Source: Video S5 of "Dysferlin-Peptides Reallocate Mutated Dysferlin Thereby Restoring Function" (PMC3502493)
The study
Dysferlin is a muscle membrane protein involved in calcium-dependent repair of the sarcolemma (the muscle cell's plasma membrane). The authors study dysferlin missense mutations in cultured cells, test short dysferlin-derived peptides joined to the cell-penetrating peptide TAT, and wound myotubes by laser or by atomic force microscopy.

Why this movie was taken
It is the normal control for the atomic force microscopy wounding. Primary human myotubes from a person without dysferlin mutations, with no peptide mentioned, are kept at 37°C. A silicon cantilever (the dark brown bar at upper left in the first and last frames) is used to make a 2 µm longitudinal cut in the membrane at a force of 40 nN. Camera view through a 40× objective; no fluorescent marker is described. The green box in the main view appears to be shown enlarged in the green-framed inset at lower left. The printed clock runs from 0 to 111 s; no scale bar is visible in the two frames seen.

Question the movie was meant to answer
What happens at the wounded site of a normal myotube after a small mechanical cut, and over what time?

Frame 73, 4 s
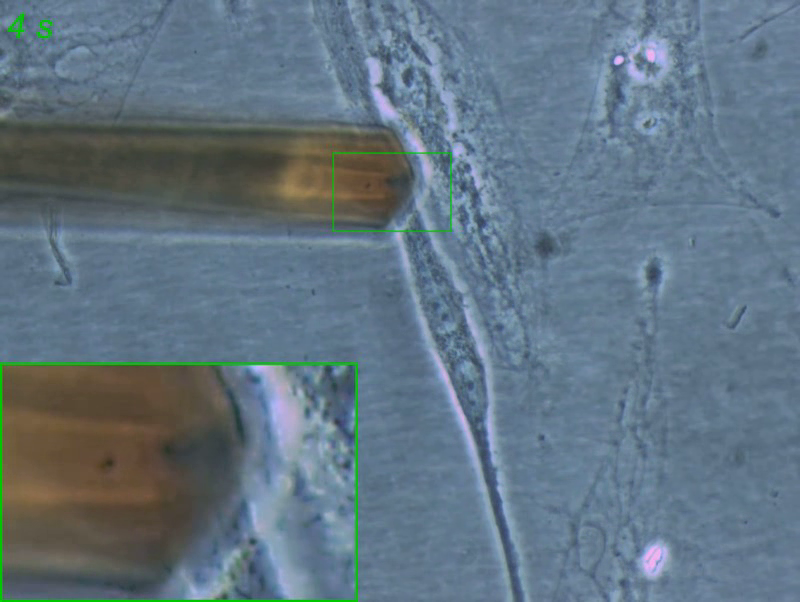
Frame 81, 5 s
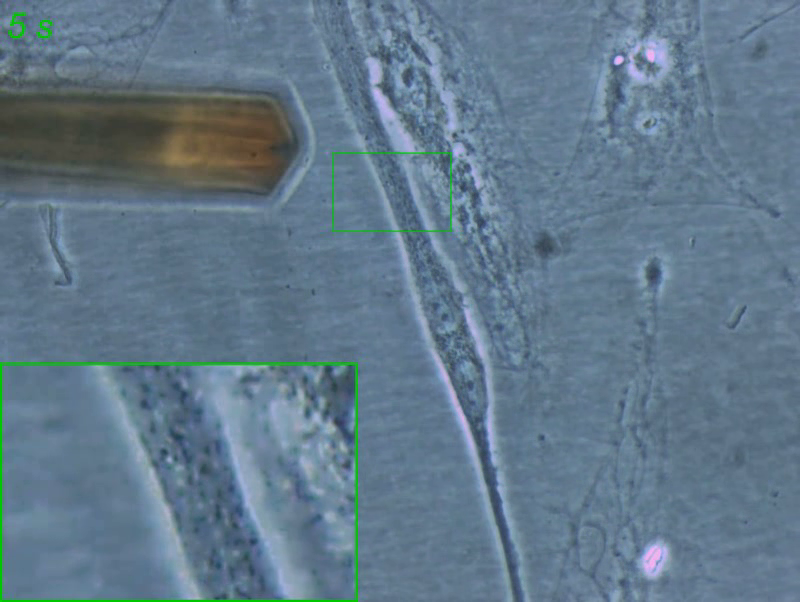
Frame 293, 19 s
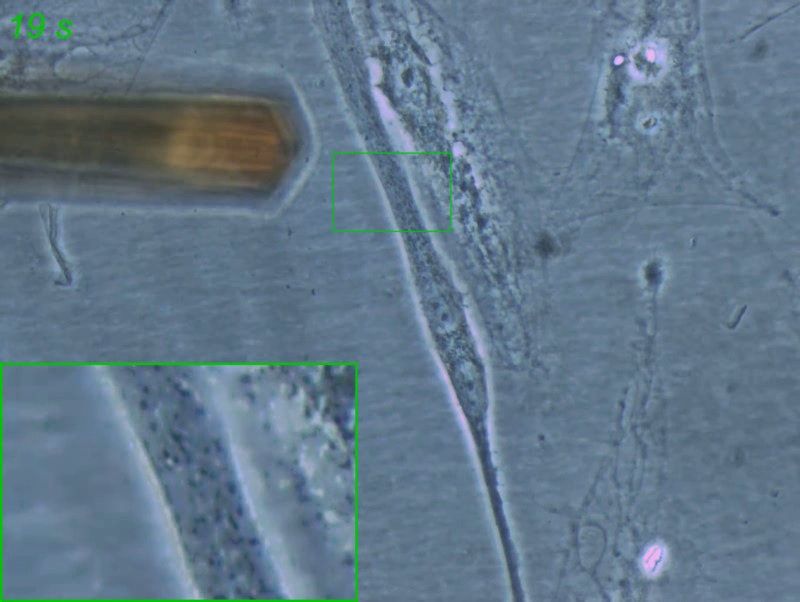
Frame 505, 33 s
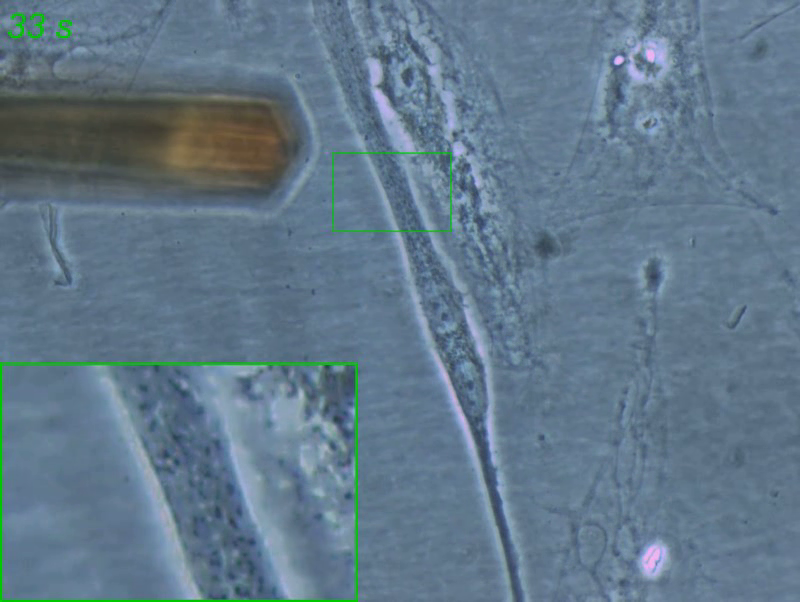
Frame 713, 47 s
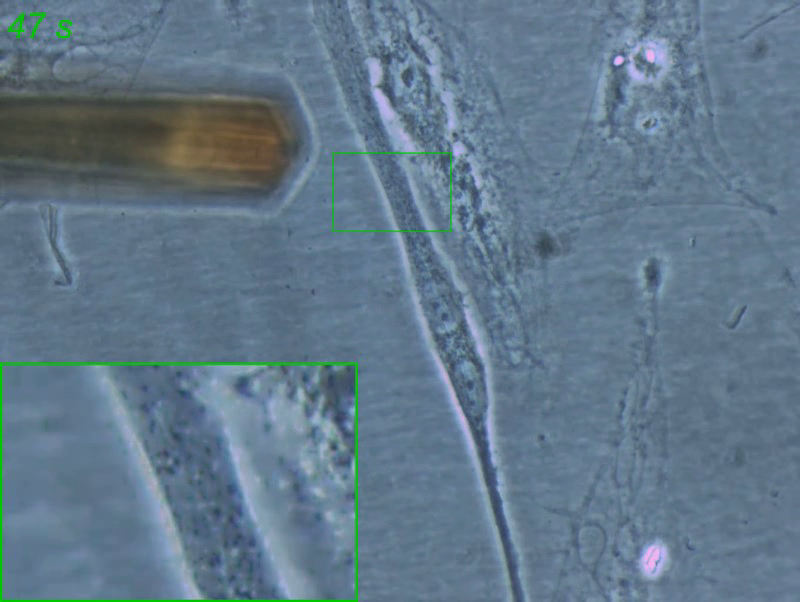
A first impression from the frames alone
A bright fleck forms at the same spot after all three strokes and fades in about 1-1.5 s. After each lift-off (frames 81, 757, 1281) the myotube carries a small bright fleck or streak. It lies where the dark tip point ended its slide, and it is gone or near ordinary texture within about 1-1.5 s. Three repeats at one place, each just after contact, tie it to the stroke. In wounded cells generally, calcium entry drives vesicle exocytosis and patch formation within seconds, so the fading could be a nick or pucker of sarcolemma closing. Elastic relaxation of a dent in the cortex, or a displaced vesicle drifting out of focus, would look the same. The mark may have started under the lever, so its full lifetime is unknown.

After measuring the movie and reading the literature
Bright cut mark fades fast after each stroke
In one normal human muscle cell, each of three strokes of a microscopic needle (3 of 3) left a micrometre-sized bright mark where the needle point stopped, losing half its brightness in under a second; the paper already shows this mark as its 'lesion', and whether the fading is membrane repair was not tested.

What cannot be said comes first. No dye, calcium-free, low-force or contact-only stroke exists, and each condition is one cell, so nothing here tests whether the fading mark is a membrane hole resealing.

What is seen: a silicon tip was drawn three times along one normal human myotube, at about 3, 48 and 83 s. In 3 of 3 strokes the tip point slid about 17 inset pixels and stopped at the same place. In 3 of 3, the largest brightening in the whole segment after lift-off lay within about 1.3 um of that place, at 58, 41 and 40 grey levels against 15-19 for the next peak. It halved in 0.4-0.8 s and reached one fifth in 1.4-1.6 s, as the first reader judged. Surrounding granules barely move and distant contrast changes little, so this is neither refocusing nor recoil of the whole segment.

Some measurements go against it. Among 311 contact-free frames, the strongest changes, up to 27, sit at the same spot, 14-16 s after the third stroke; elsewhere none exceeds 23. With a matched baseline a few frames after lift-off the third stroke scores 30, only just above that. A dark granule lost from the spot inflates stroke 1, and the second stroke's peak later rises again. Drifting granules therefore contribute to the signal there, though they do not readily explain three marks timed to lift-off.

Two other AFM movies were opened. Both (2 of 2) show a new mark near the tip, within about 3 um. Neither fades within 2 s. The peptide-treated mutant's streak halves in 7 s. The untreated mutant's mark, absent before the stroke, grows over 10-15 s and stays. That favours the mark being injury, whose fate differs between these cells. A dent relaxing at the contact point remains nearly as likely in the normal cell, and AFM-made pores in lung cancer cells took tens of seconds to close.

The phenomenon is in the source paper. Figure 4A arrows this spot as the lesion; B and C show it gone; the legend says it 'closes rapidly'. I found no fade time and no mention of three strokes. Its '5 s after wounding' matches the movie clock, within about half a second of lift-off. Faster repair of repeated wounds is known in other cells; these three strokes do not show it.

Verdict: observation confirmed, 3 of 3 in one cell; repair reading untested and only partly supported; already in the paper, with timing and repetition added.

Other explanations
1) Passive relaxation of a dent or pucker confined to the contact point, with no hole or active repair: about 40%. For: sub-second, same on each stroke. Against: no recoil of surrounding granules (at most 0.7 px); S6 grows. Untested: contact-only stroke. 2) Granule or vesicle pushed by the tip, drifting or refocusing: about 13%. For: dark granule lost at stroke 1; unprovoked bright texture at the same spot, frames 1495-1519. Against: same place and polarity 3 of 3 times, largest change in the segment each time. 3) Focus, illumination or compression as the lever leaves: under 2%; far contrast nearly flat, mark local. 4) Chance texture on all three occasions: under 1%; away from the site the null never exceeds 23.1.

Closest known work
Nearest: PMC3502493 (source, opened): same mark, same cell, called a rapidly closing lesion. Left as new: only the fade time and the 3-of-3 repetition at one site. PMC9029135 (opened, passages): AFM-made 2 um pores in lung cancer cells followed by phase contrast, closing in about 13-23 s to tens of seconds; same readout, other cell and probe, slower. PMC3413670 (opened, passages): re-wounded MDCK cells reseal faster (rate 0.025 to 0.051 per s, by dye loss); here half-times 0.6, 0.4, 0.8 s show no speed-up. PMC5769656 (abstract only): the same potentiation.

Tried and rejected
Chance texture (split by location in a check, which showed the top null values lie at the site itself, frames 1495-1519). Focus or contrast change. Bulk recoil (first attempt failed on a library argument). Facilitation across strokes: tau falls but half-times do not, and stroke 1 is confounded by the lost granule. S6 and S7 marks unrelated to the tip: fitting the S5 lever shape (r 0.93-0.94) puts the S6 tip near (392,343) after the 79 px stage shift against a first mark near (386,336), and the S7 tip near (555,380) against (548,372): offsets of 9-11 main-view px, about 2.5-3 um, so 'near', not exact. A check failed on a missing file name and was rerun as a check.

